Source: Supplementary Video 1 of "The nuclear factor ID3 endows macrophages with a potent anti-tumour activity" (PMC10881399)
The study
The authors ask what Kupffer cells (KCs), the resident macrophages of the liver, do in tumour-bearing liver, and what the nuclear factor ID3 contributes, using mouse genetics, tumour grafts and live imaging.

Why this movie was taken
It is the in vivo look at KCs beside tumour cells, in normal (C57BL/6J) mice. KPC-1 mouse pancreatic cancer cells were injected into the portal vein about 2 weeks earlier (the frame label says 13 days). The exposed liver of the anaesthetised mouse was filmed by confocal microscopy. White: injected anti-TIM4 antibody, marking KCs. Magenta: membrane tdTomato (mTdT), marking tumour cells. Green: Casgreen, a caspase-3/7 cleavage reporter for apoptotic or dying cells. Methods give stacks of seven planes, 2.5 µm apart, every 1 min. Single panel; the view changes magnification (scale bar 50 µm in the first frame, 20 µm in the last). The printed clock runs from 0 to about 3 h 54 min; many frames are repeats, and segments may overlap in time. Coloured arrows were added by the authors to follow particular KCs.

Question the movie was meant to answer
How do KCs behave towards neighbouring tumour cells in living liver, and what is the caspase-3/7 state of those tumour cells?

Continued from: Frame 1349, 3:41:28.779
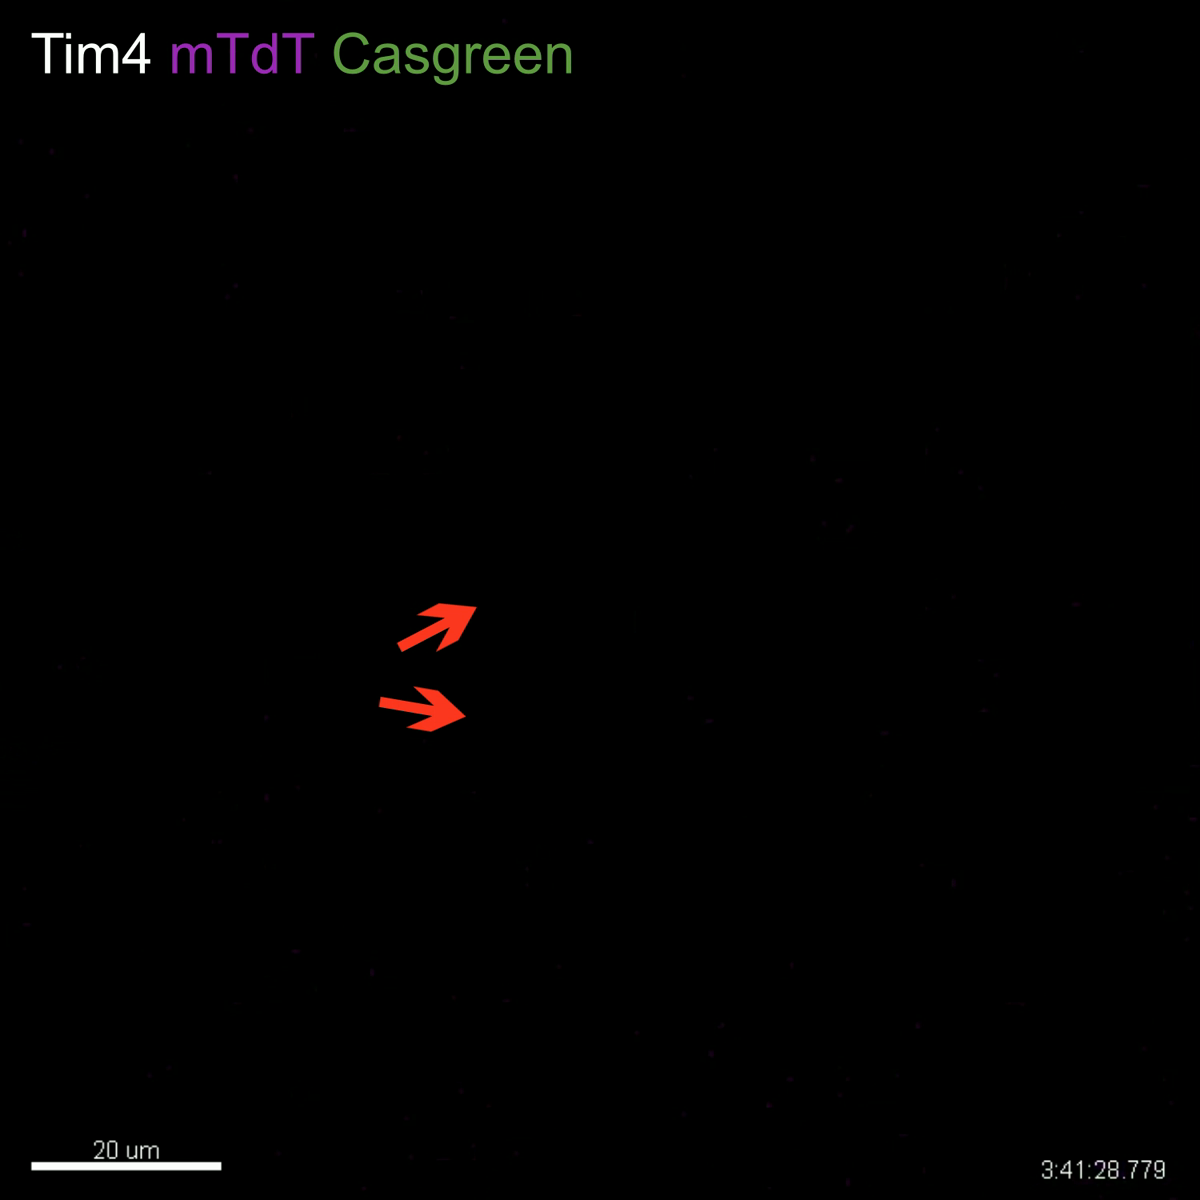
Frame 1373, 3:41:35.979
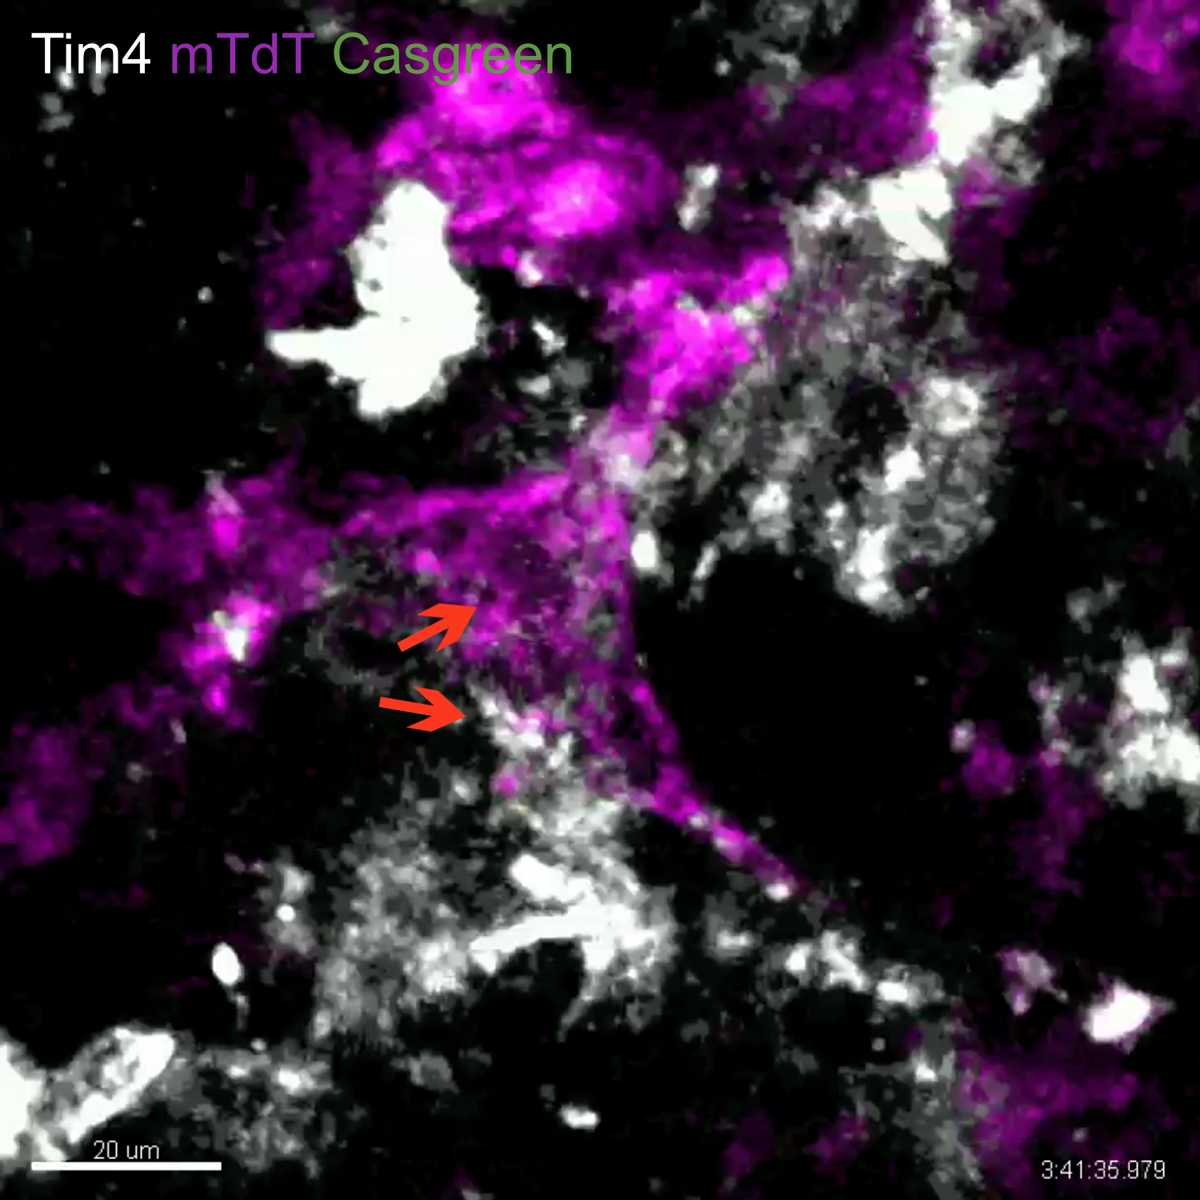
The tumour structure keeps its shape in these seven seconds, which are shorter than one sampling interval, so the restored TIM4 view adds position rather than movement. Kupffer cells grip it at several points. TIM4 overlaps tdTomato most densely at the narrow neck between stalk and sheet, where the large, diffuse Kupffer cell borders the stalk. At the upper arrow, only fine TIM4 speckles cover the sheet, beside a faint TIM4 arc around a dark space. The macrophage there is probably spread thin, though shed or transferred TIM4-labelled membrane would look similar.

At the lower arrow, the neighbouring Kupffer cell presses a TIM4-rich edge against the sheet. Small tdTomato spots lie within this contact zone, as nibbling (trogocytosis) would produce, but fine tumour projections crossing in depth are equally possible. The sheet remains continuous and unenclosed, favouring sustained, shared contact over whole-cell engulfment. No separate Casgreen signal is evident.

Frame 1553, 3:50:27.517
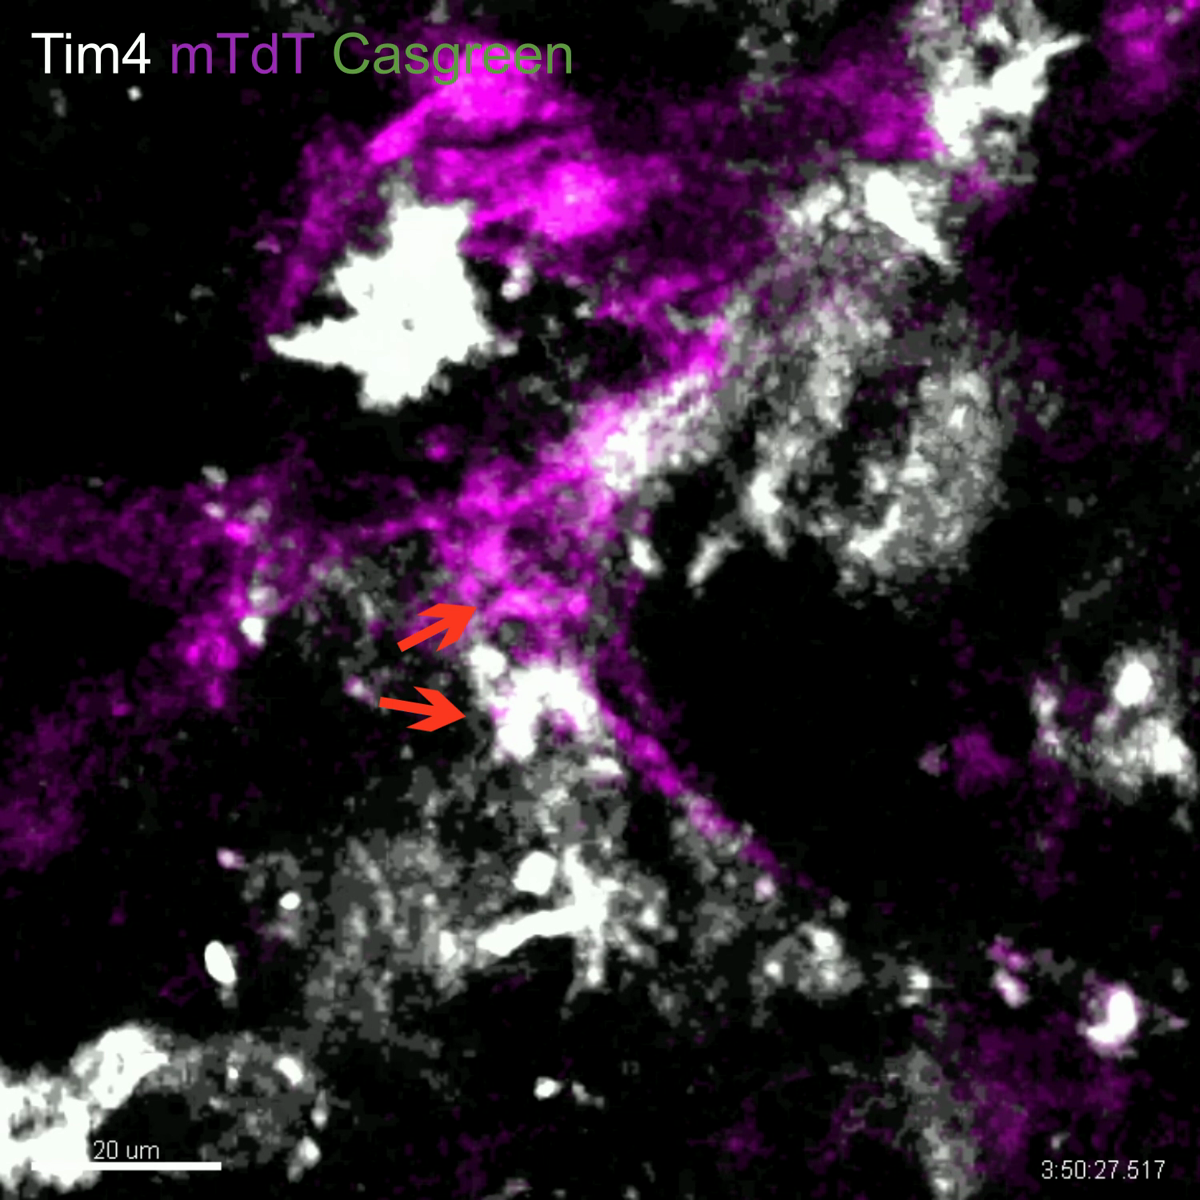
The Kupffer cells tighten their grip at two places over these nine minutes, and the tumour structure draws in between them. At the lower arrow, the neighbouring Kupffer cell's fine edge thickens from about 3:44 into a TIM4-dense arch roughly 13 µm wide, its dense area growing from about 12 to 70 µm², with a little tdTomato in its hollow. This could be an actin-driven cup gripping or nibbling tumour membrane, but its closure is not visible and overlap in depth could look similar. Along the stalk, the large, diffuse Kupffer cell builds a second TIM4-rich contact, about 15 µm long.

Between these contacts, the broad tumour sheet condenses into bright strands that ring a dark space, probably its nucleus or a vacuole. This suggests contraction or traction, not whole-cell engulfment: with TIM4 briefly hidden at 3:43, tdTomato runs unbroken through a broad stalk, the sheet and the thin process. The exposed stalk then narrows, which may simply be TIM4-rich membrane covering it. No separate Casgreen signal appears, though dense TIM4 could mask it.

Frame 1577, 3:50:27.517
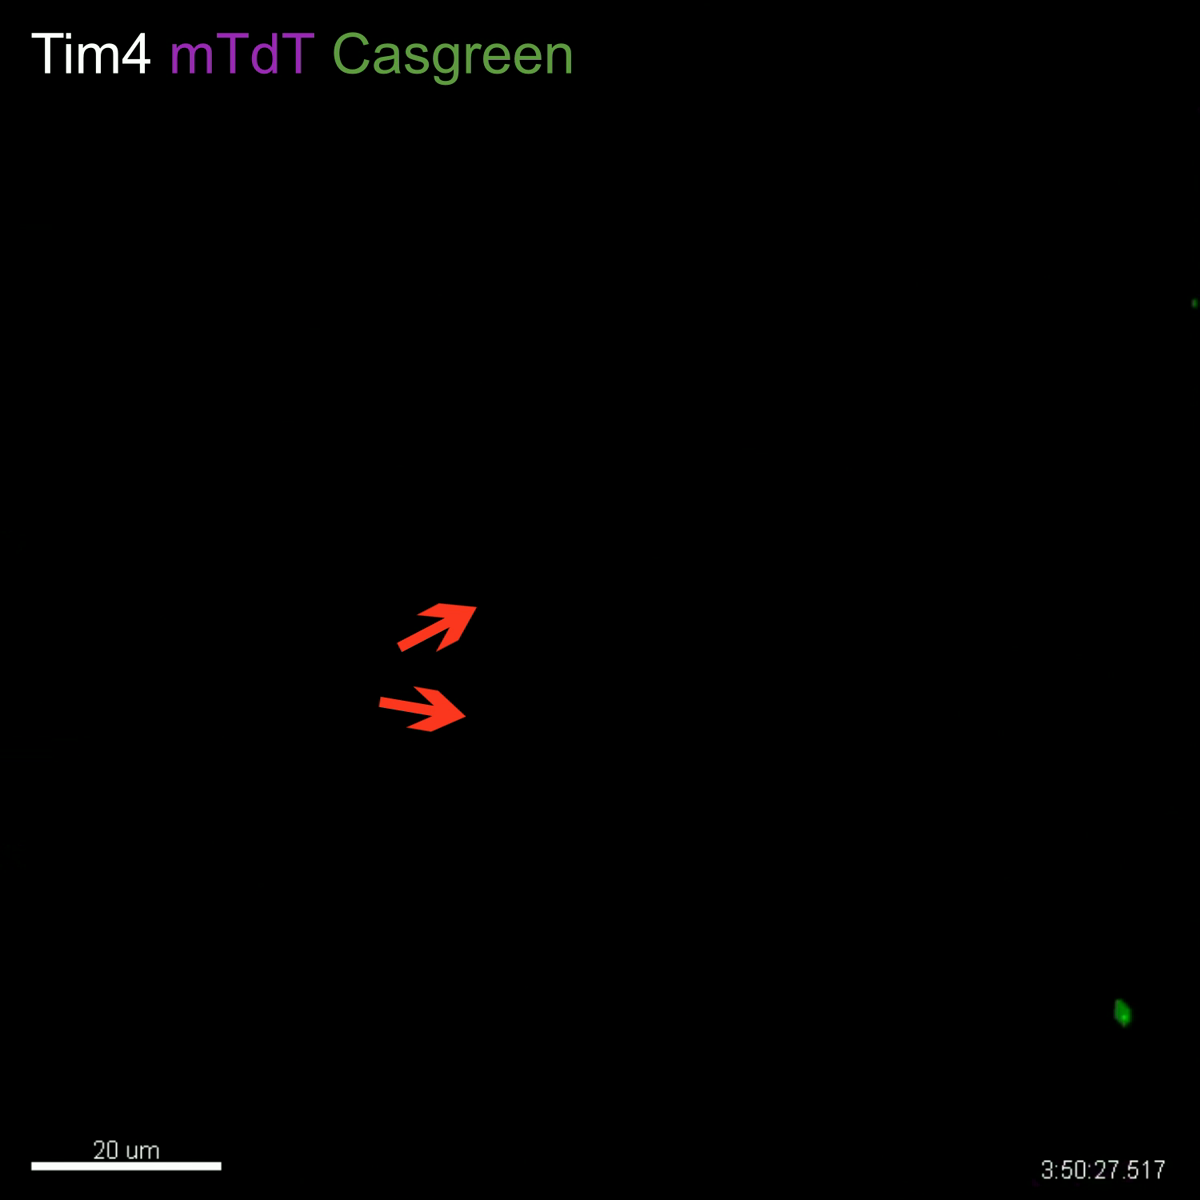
The contacted tumour structure still shows no detectable caspase-3/7 activity after nearly four hours beside Kupffer cells. The clock has not moved, and Casgreen alone stays dark over stalk, sheet, thin process and both arrowed contacts, even after strong brightening. A compact body about 2–3 µm across at the old debris site is Casgreen-positive again, so this negative is stronger than the one at 3:41. It lies where the dark tdTomato-positive body sat at 3:41, so the earlier darkness probably reflected focus or depth.

With TIM4 hidden, tdTomato continues from the overlying tumour mass through a stalk about 7 µm wide into the sheet. The apparent stalk narrowing was therefore largely TIM4 covering it, which supports a tumour–tumour connection. At the lower arrow, short tdTomato lobes extend from the sheet into the arch's footprint. The Kupffer cell is probably gripping or nibbling tumour membrane there, though a tumour protrusion crossing in depth could look alike; no detached piece or whole-cell uptake is evident.

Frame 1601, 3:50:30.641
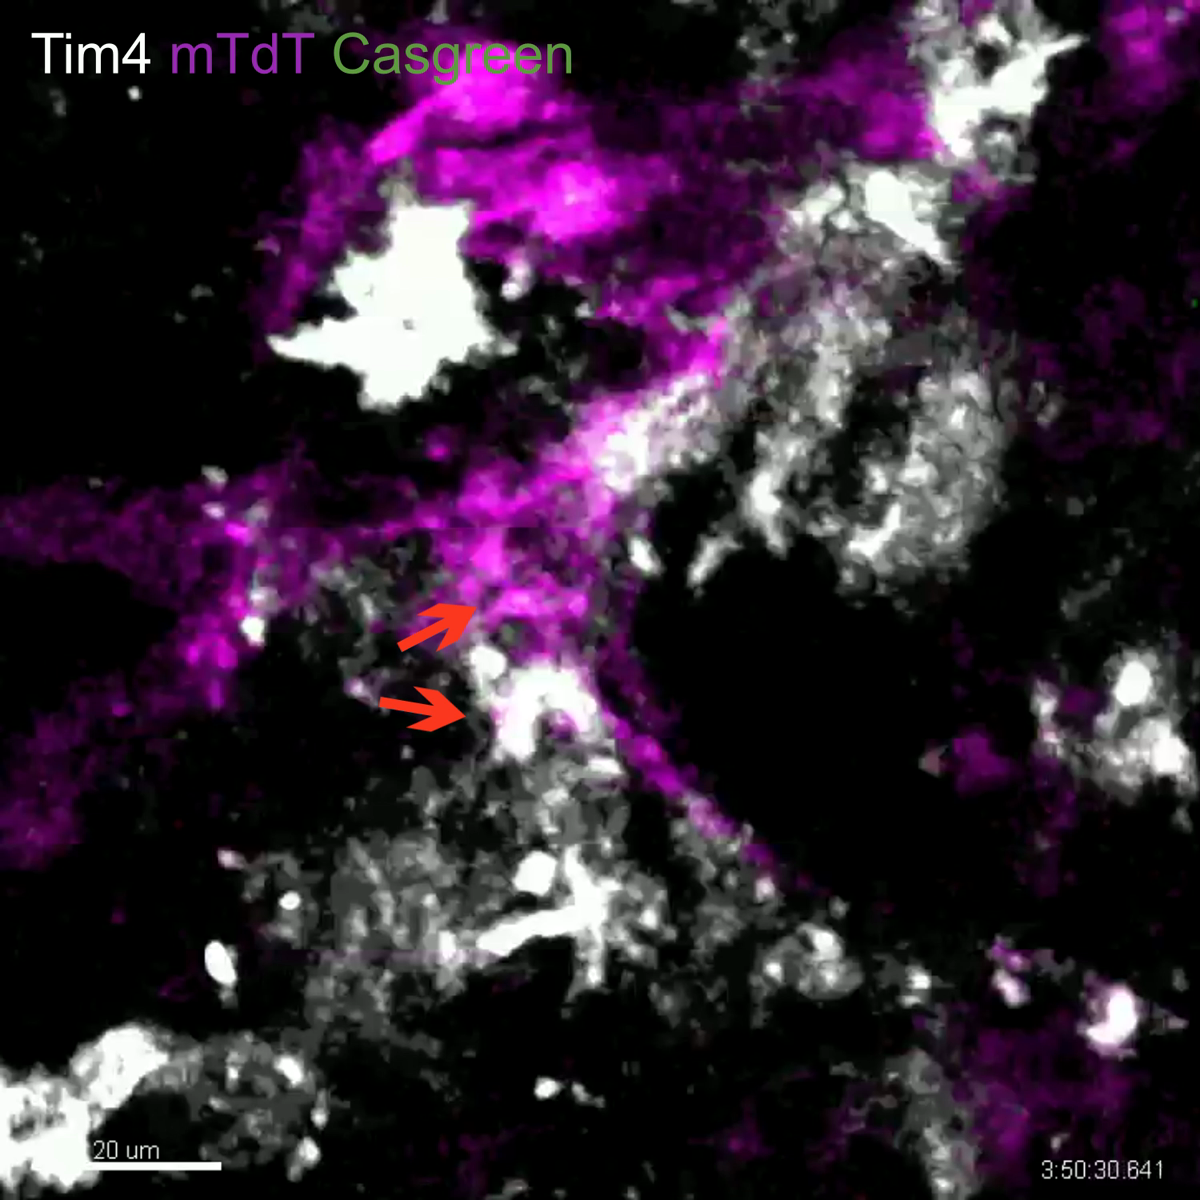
The Kupffer cells hold the tumour structure at the same two contacts. These three seconds are shorter than one sampling interval, so the restored markers add position, not movement. The large, diffuse Kupffer cell lays dense TIM4 along the stalk, over tumour membrane just seen to continue beneath it. The neighbouring Kupffer cell keeps its TIM4-rich arch against the sheet's underside, with a little tdTomato in the hollow. Such opposed grips could place the tumour cell under tension and allow nibbling, but tdTomato still joins stalk, sheet and thin process, so whole-cell uptake is not evident.

The Casgreen-positive body just seen coincides with a compact TIM4- and tdTomato-positive body at the debris site, which supports an apoptotic tumour remnant coated by antibody or macrophage membrane, though autofluorescence remains possible. Its Casgreen is invisible under saturated TIM4 here, so my merged-view statements about absent Casgreen carry little weight at dense contacts; the Casgreen-only views remain the real evidence.

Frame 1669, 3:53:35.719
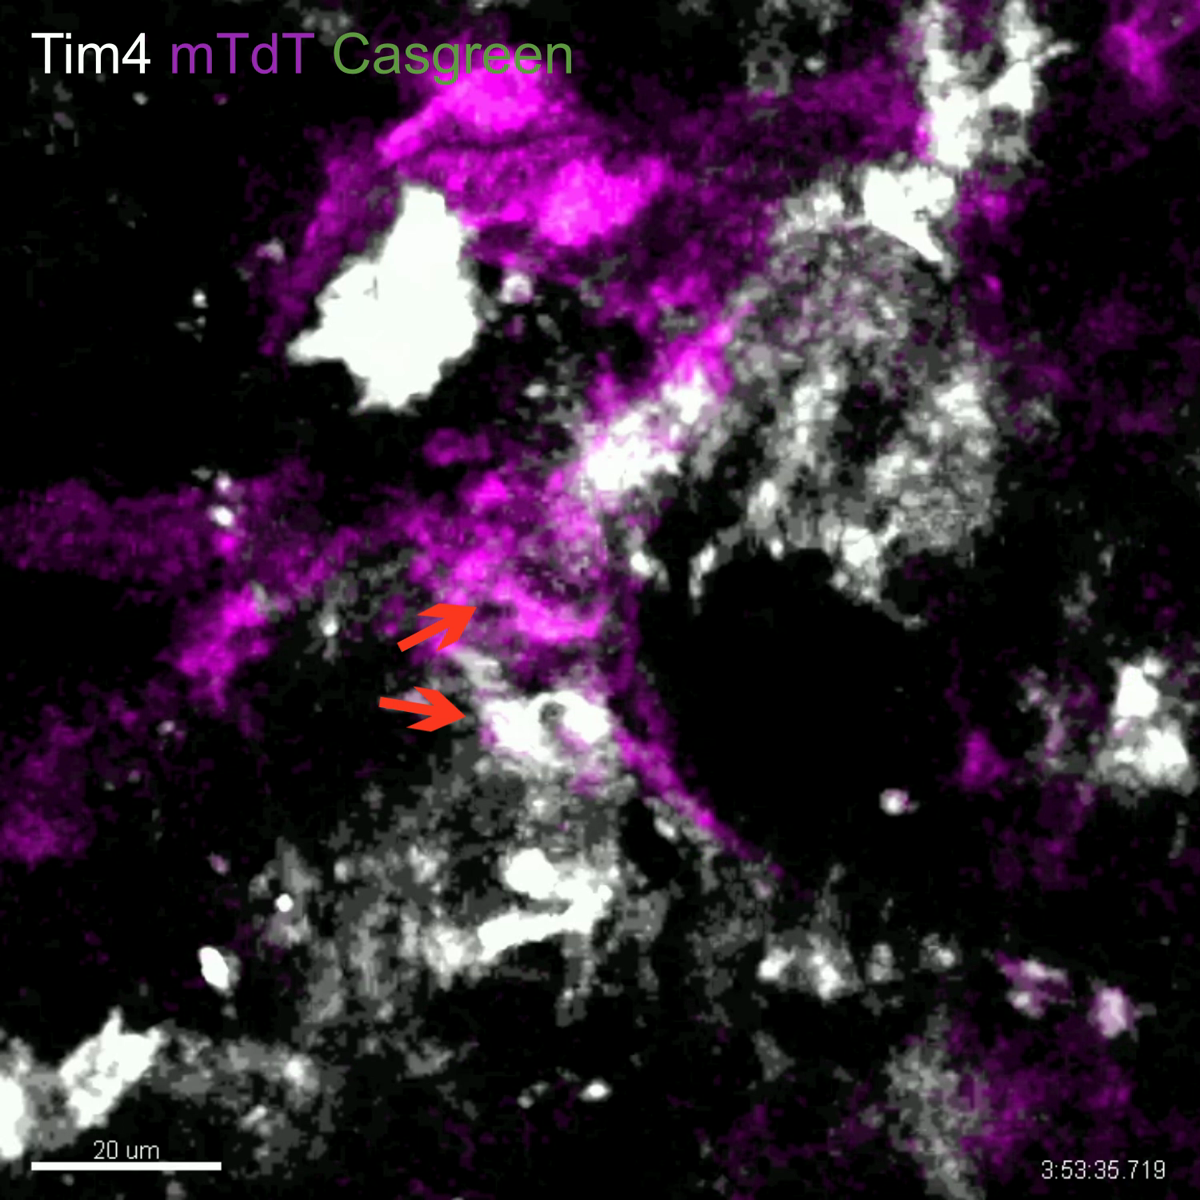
The neighbouring Kupffer cell rearranges its grip at the lower arrow in these three minutes, in a way that suits nibbling. Its TIM4-rich arch changes from an open hollow to a near-closed ring about 14 µm wide, around a dark gap of 2–3 µm, without adding dense TIM4 area, so membrane already there is closing in rather than more arriving. With TIM4 briefly hidden, tdTomato lobes form a beaded cluster roughly 10–12 µm across in that footprint, joined to the sheet only by faint signal. The macrophage is probably drawing in tumour membrane by actin-driven trogocytosis. In other intravital work, Kupffer cells grabbed fragments from tumour cells without engulfing whole ones, although nibbling could not be told from uptake of apoptotic bodies [PMC10104906]. Here the ring's gap holds little tdTomato, so I cannot show that it closed on a piece; a tumour protrusion crossing in depth could look similar.

The rest of the target holds together: tdTomato stays continuous through stalk, sheet and thin process, while the second Kupffer cell keeps its TIM4-dense contact on the stalk. No Casgreen is evident on the target in the TIM4-hidden view. The movie therefore ends with a remodelling, apparently living tumour structure held by Kupffer cells and perhaps nibbled, without demonstrated killing or whole-cell engulfment.

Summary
Kupffer cells stay resident in the liver sinusoids and reach out with thin, probably actin-driven membrane to handle what lodges beside them. Here they touch pancreatic tumour cells from the start. One Kupffer cell drapes over a branched tumour structure and keeps contact as TIM4 redistributes from a bar to a crescent to patches. The tumour structure contracts into a rounded body by 0:55. Its long process thins and beads by 1:18, and a compact tdTomato body with TIM4 at its core or end condenses to about 7 × 10 µm by 1:49, then disappears by about 2:12. The structure spreads again and its process thickens by 3:09, to about two thirds of its first length. TIM4-dense membrane surges over the tumour neck between 2:54 and 3:12 and withdraws within minutes. From about 3:44 a neighbouring Kupffer cell builds a TIM4-rich arch against the structure, nearly a closed ring at 3:53, while another holds the stalk. The tumour structure remains continuous, so the Kupffer cells probably remodel, grip and perhaps nibble it, without visible whole-cell engulfment.

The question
The movie answers partly. It clearly shows sustained, changing contact: Kupffer cells persist beside the same tumour structure for nearly four hours. The contacted structure shows no detectable caspase-3/7 activity in the Casgreen-only views at 0:00, 0:55, 1:49, 3:41 and 3:50. The wide view at 0:00 is strong evidence, because other cells shine while the tumour structure is dark; the 3:41 view is weakest, because nothing in the field was positive. The authors' display levels for Casgreen and tdTomato change during the movie, so faint signal could be missed and brightness should not be compared across 0:55 and 1:49. Engulfment is not settled: the bodies at 1:18–1:49 and the ring at 3:53 fit partial uptake, but TIM4 covering a bridge or overlap in depth explains much of it. In the companion culture movie, by contrast, a Kupffer cell's membrane closes right round a tumour cell within about 15 minutes and tdTomato then breaks into granules inside it; that never happens here. Caspase signal there is seen only later, in extruded debris, so a dark reporter does not rule out early uptake. One followed structure cannot show killing, frequency or ID3's role.

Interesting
First, the tumour process collapses by 1:18 and partly recovers by 3:09. This could be recovery after macrophage traction, spontaneous motility, or movement in depth. I am moderately sure of the shape change, although dimmer tdTomato display between 0:55 and 1:48 exaggerates it, and less sure of its cause. Compare contacted with uncontacted tumour cells, with and without Kupffer cell depletion, in full z-stacks at fixed display.

Second, a compact tdTomato body fades while TIM4 membrane later surges over the neck and retreats. The body could be membrane taken up and carried away, or tumour membrane unfolding or leaving the imaged depth. Confidence is low. A tumour-expressed pH-sensitive reporter, or correlative electron microscopy, would show whether it enters a phagosome.

Third, one compact, TIM4-bright Kupffer cell has small tdTomato bodies within its outline in the TIM4-hidden views from 0:00 to 3:52, and those checked with Casgreen alone at 1:49 and 3:41 are dark. They are probably retained tumour membrane, which would mean nibbling began before filming; other intravital work describes Kupffer cells carrying tumour fragments [PMC10104906]. Autofluorescent lysosomes are the main alternative. Sort Kupffer cells by tdTomato content and TIM4 level, using tumour-free liver as the control, then image and sequence them.

